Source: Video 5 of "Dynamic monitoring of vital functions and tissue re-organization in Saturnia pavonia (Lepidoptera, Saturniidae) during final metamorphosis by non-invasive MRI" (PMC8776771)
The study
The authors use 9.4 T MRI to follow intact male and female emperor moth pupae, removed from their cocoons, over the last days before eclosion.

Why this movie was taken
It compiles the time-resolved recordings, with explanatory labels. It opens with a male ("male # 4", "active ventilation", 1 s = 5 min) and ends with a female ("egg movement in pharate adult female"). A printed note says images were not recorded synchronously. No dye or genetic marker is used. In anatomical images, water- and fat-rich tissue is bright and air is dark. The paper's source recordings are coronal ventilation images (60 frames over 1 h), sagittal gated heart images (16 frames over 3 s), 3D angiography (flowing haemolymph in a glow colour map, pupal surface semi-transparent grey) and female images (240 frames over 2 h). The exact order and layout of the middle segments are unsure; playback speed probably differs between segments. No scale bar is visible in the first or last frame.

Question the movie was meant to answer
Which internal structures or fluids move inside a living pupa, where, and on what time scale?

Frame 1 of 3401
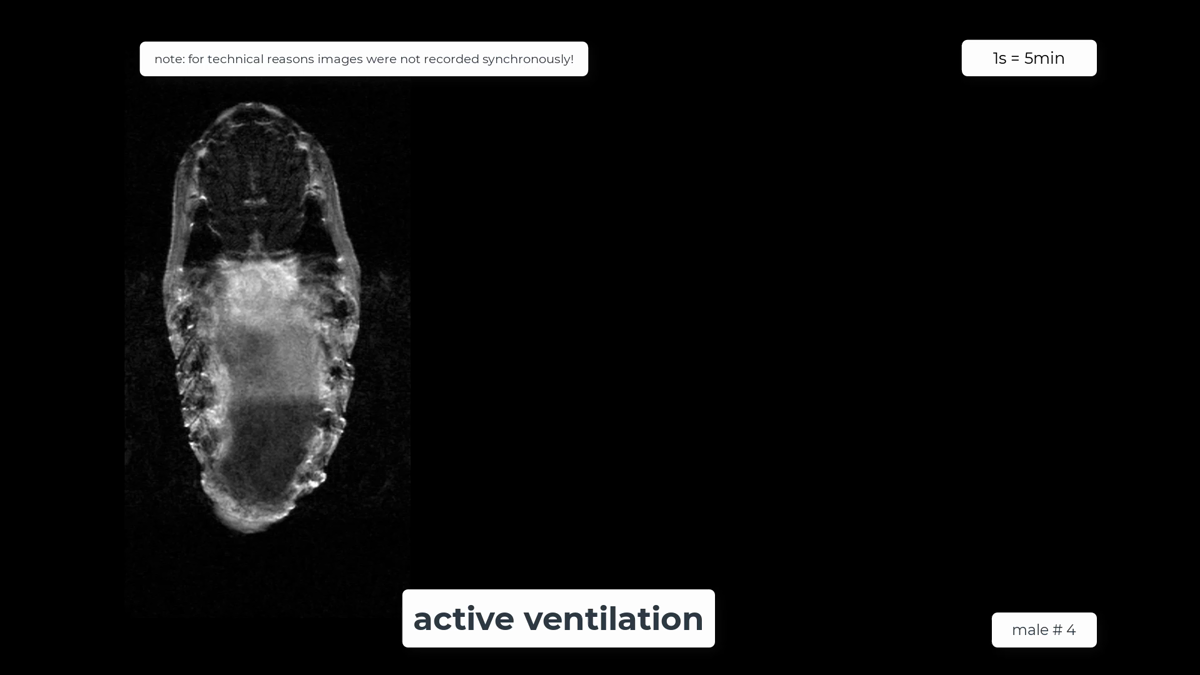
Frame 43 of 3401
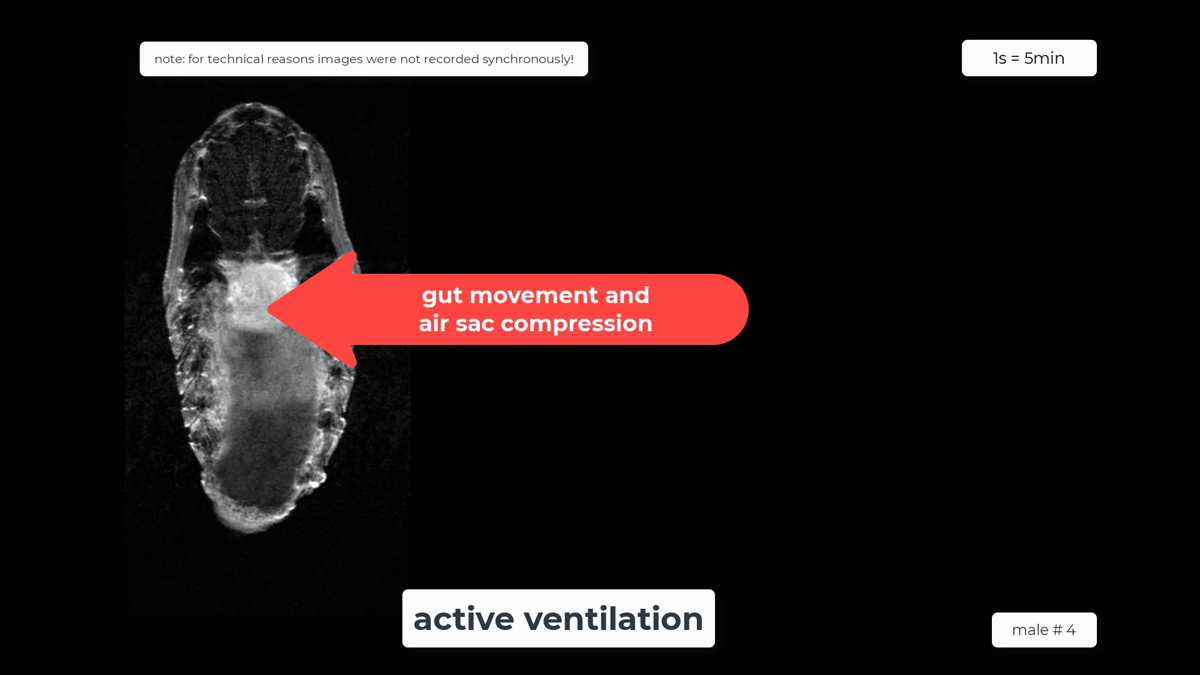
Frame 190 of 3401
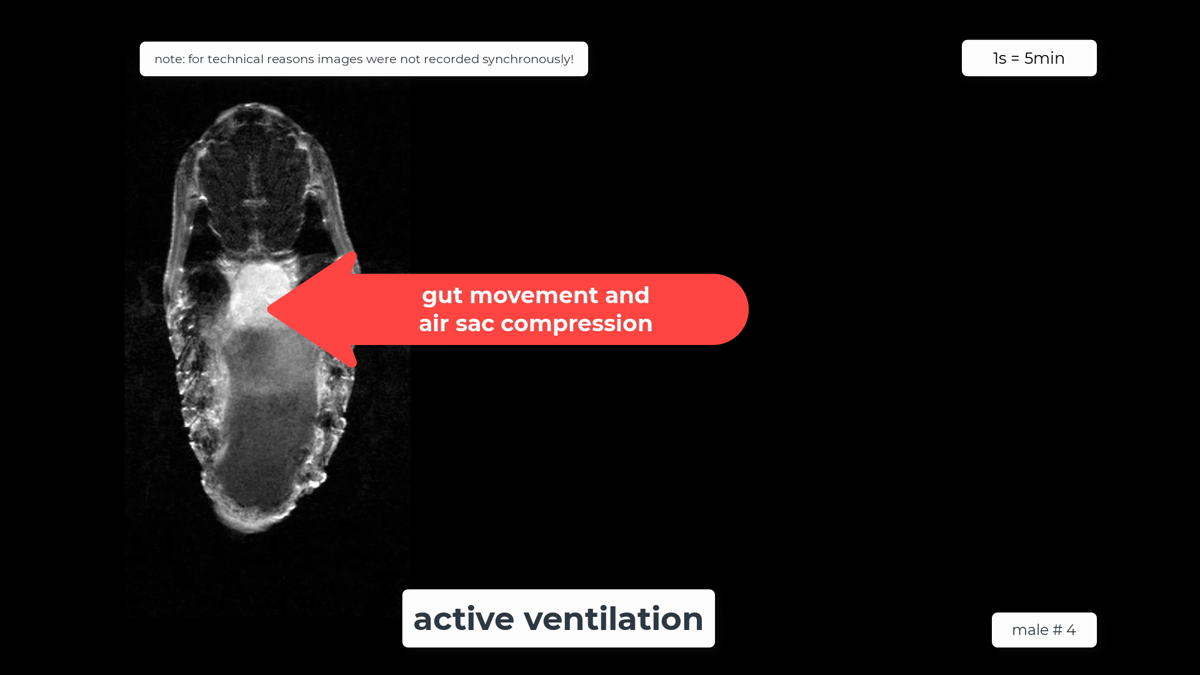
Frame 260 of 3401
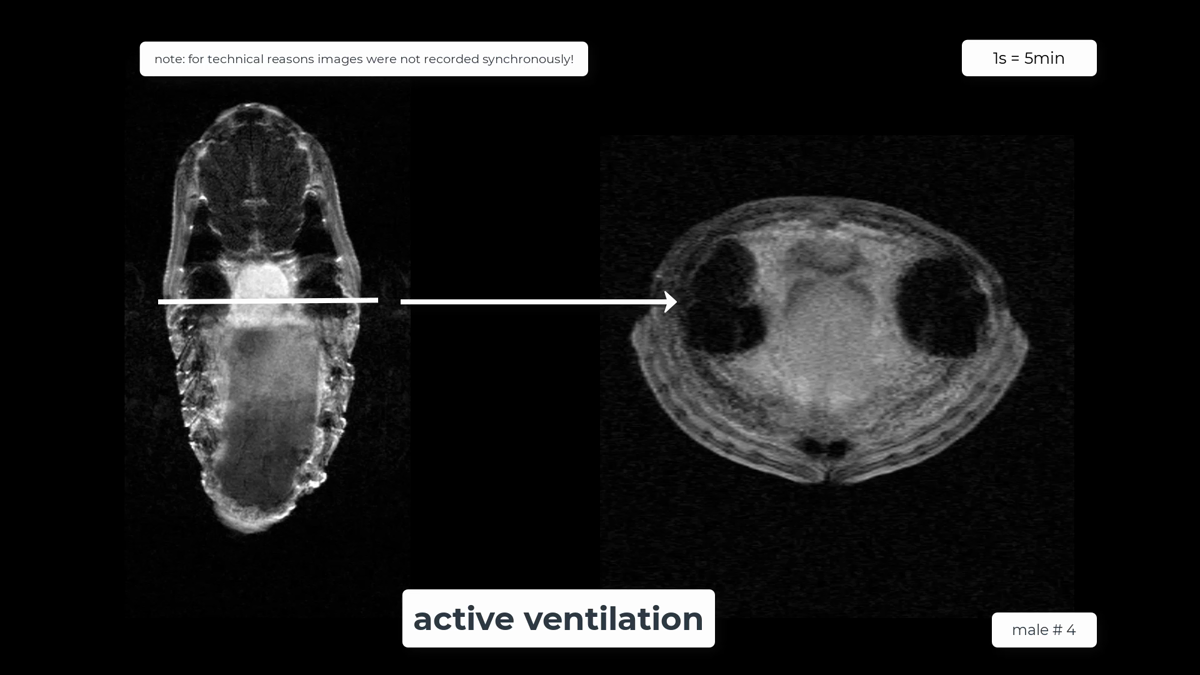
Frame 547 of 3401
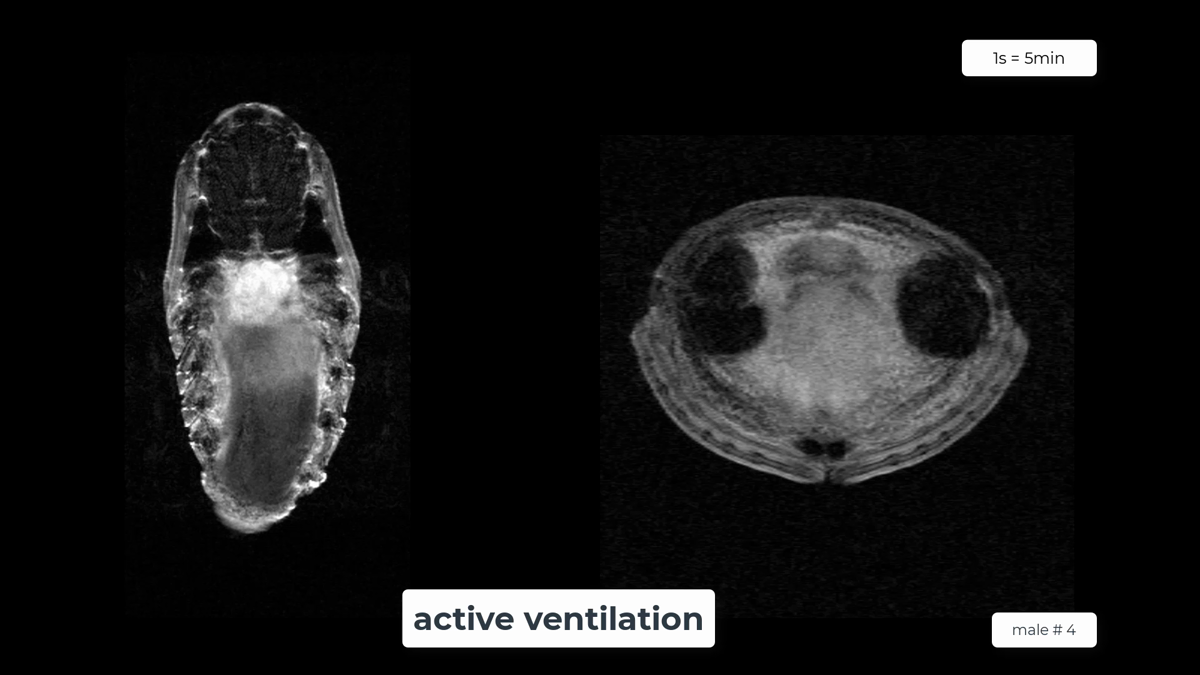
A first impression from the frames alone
A shared cadence of roughly ten minutes could be heartbeat-reversal haemolymph tides rather than purely muscular breathing. Sac compressions in males 4 and 2 and egg-shuffling bouts in the female recur about every 8 to 15 minutes. Male 5's gut shuttles more slowly, about three times an hour. In adult Lepidoptera, periodic heartbeat reversal moves haemolymph between thorax and abdomen, so one region's air spaces shrink while the other's expand. Male 2 shows that reciprocal pattern. The heart clip shows only headward beats, gated and looped, so a reversal locked to the bouts would have been invisible. I infer that the bouts may mark backward or paused phases of the heart, possibly combined with abdominal contractions. The authors' label attributes male 5's gut movement to muscle contraction.

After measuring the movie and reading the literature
Pupal air-sac squeezes: real, slow, cause untested
In one emperor moth pupa filmed for an hour, the rear air sacs were squeezed five times while the front sacs and chest air tubes widened, but nothing in these recordings shows whether a reversing heartbeat or muscle does the squeezing.

The claim that these bouts follow the heart cannot be tested here: heart direction was recorded across none of them. The claim of a shared ten-minute clock was tested and fails.

The compilation exaggerates regularity. Males 2 and 5 are each one 150-frame clip on repeat, male 4's coronal view one 300-frame clip, the heart a very short loop. Matching male 2 to Supplementary Video 1 shows that one pass contains all 60 source images, an hour. I measured unique images only.

Male 2 makes five full compressions in the hour, 9 to 14 minutes apart, and one weak one. Each builds over about three minutes and lets go within one or two. In five of five, dark air area in the caudal sacs falls by about half, thoracic air more than doubles, and the cranial abdominal sacs enlarge by roughly 9%, whichever darkness threshold is used. In-slice air is not fully conserved, and a few outline rows shift by about a pixel with the bouts, so a small outer movement remains possible. The shift itself is what Fig. 4 of the paper reports.

Male 4's axial view gives nine compressions about 13 minutes apart on an assumed scale; its coronal view has no clean period. The female has 17 irregular egg movements in two hours, mean interval 7 minutes. Male 5 shows two large gut shifts and smaller ones. Two of four animals are similar; four are not. Reciprocity was counted in male 2 alone.

The authors infer muscle, from muscle-like T2 round the gut and a still exterior. Rapid release suits that, but no muscle, pressure or spiracle record exists. A reversing heart could also move fluid backward and widen thoracic tracheae. The heart cine is one averaged headward wave, rebuilt from 7 min 21 s of scanning, less than one male cycle, so it neither shows nor excludes reversal. Cranial abdominal sacs enlarging with the thorax fits an internal squeeze somewhat better than a simple thorax-abdomen tide. I give reversal as main driver about 10-12%.

The paper calls heart and ventilation independent by comparing beat rate with ventilation rate, which does not address reversal. Its stated 10-20 compressions per hour is two to four times what Video 1 holds. The butterfly study it cites for '10-20 pulses per hour' reports a 10-20 minute cycle. Whether this is a unit slip or other animals breathed faster cannot be settled here.

Decisive test: ungated heart direction recorded with sac volume through several bouts.

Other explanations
1. Heartbeat-reversal haemolymph tide as main driver: about 12%. FOR: thorax/abdomen reciprocity is what a backward-pumping phase could give; PMC8444497 describes tidal flow of air and haemolymph in Lepidopteran wings and lists Wasserthal's 'Heartbeat reversal and its coordination with accessory pulsatile organs and abdominal movements in lepidoptera' (title only). AGAINST or missing: direction recorded through 0 bouts. The cine phase runs about one cycle from tail to head, but it is rebuilt from a 7 min 21 s gated scan, shorter than one male cycle, so it neither shows nor excludes reversal. Cranial ABDOMINAL sacs expand with the thorax in 5 of 5, not predicted by a simple thorax-abdomen tide. The angiogram does not give direction.
2. Coelopulse-like extracardiac pulses: about 10%. Described in Manduca pupae by MRI; the air-sac cycles there last a few seconds, far faster.
3. Gut peristalsis with passive sac compression: about 12%; suits male 5 and perhaps the female.
4. Other or mixed: about 6%.
Loop artefact explains exact repetition in the compilation, not the bouts among unique source images. Aliasing of faster events in male 2 is unlikely, since each bout is a 3-4 image ramp, but it was not tested with faster imaging.

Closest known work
Nearest: PMC8776771 (source, opened): same bouts and reciprocity, attributed to muscle; stated rate differs; reversal not seen in what I read. What is left as new is only the measured count and the rate discrepancy; the reversal idea stays a hypothesis.
PMC3931798 (Iwata 2014, opened, passages read): Junonia pupal wing contraction pulses, cycle 10-20 min, though another passage gives one per 35 min on average over a 10 h period; authors consider them too slow and rare to be caused by the heart or accessory pulsatile organs. Wing tissue, different stage, no air sacs.
PMC3061581 (Hallock 2008, opened, passages read): MRI of Manduca pupae, air-sac compression over a few seconds and coelopulse-like abdominal motion; no minutes-scale cadence in the passages read.
PMC8444497 (opened, passages read): tidal flow in Lepidopteran wings, citing Wasserthal 1976 and 1981.
PMC6237780 (opened, passages read): slow low-frequency wing contractions in butterfly pupae.
PMC2944847 and PMC5007674: abstracts only (mosquito retrograde propulsion; cricket air sacs).
Wasserthal's originals were not read.

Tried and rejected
Tests the claim needs: (a) heart direction phase-locked to bouts, cannot be run, no simultaneous recording; (b) bouts after silencing the heart, cannot be run; (c) common cadence across animals, run, came out against (2 of 4 similar); (d) reciprocity per event, run, 5 of 5 in male 2 only.
Rejected analyses: counting cycles on the looped compilation; fixed-ROI brightness for male 4 coronal, dominated by drift, then principal components, still no clean period; Fourier period for the female (37 and 11 min peaks), replaced by peak picking; 'phase jumps' in the heart cine are read as contrast inversions of the tracked wall, an inference, so the headward reading is also supported by Fig. 5A; angiography pause test, not used because slice order is unknown.

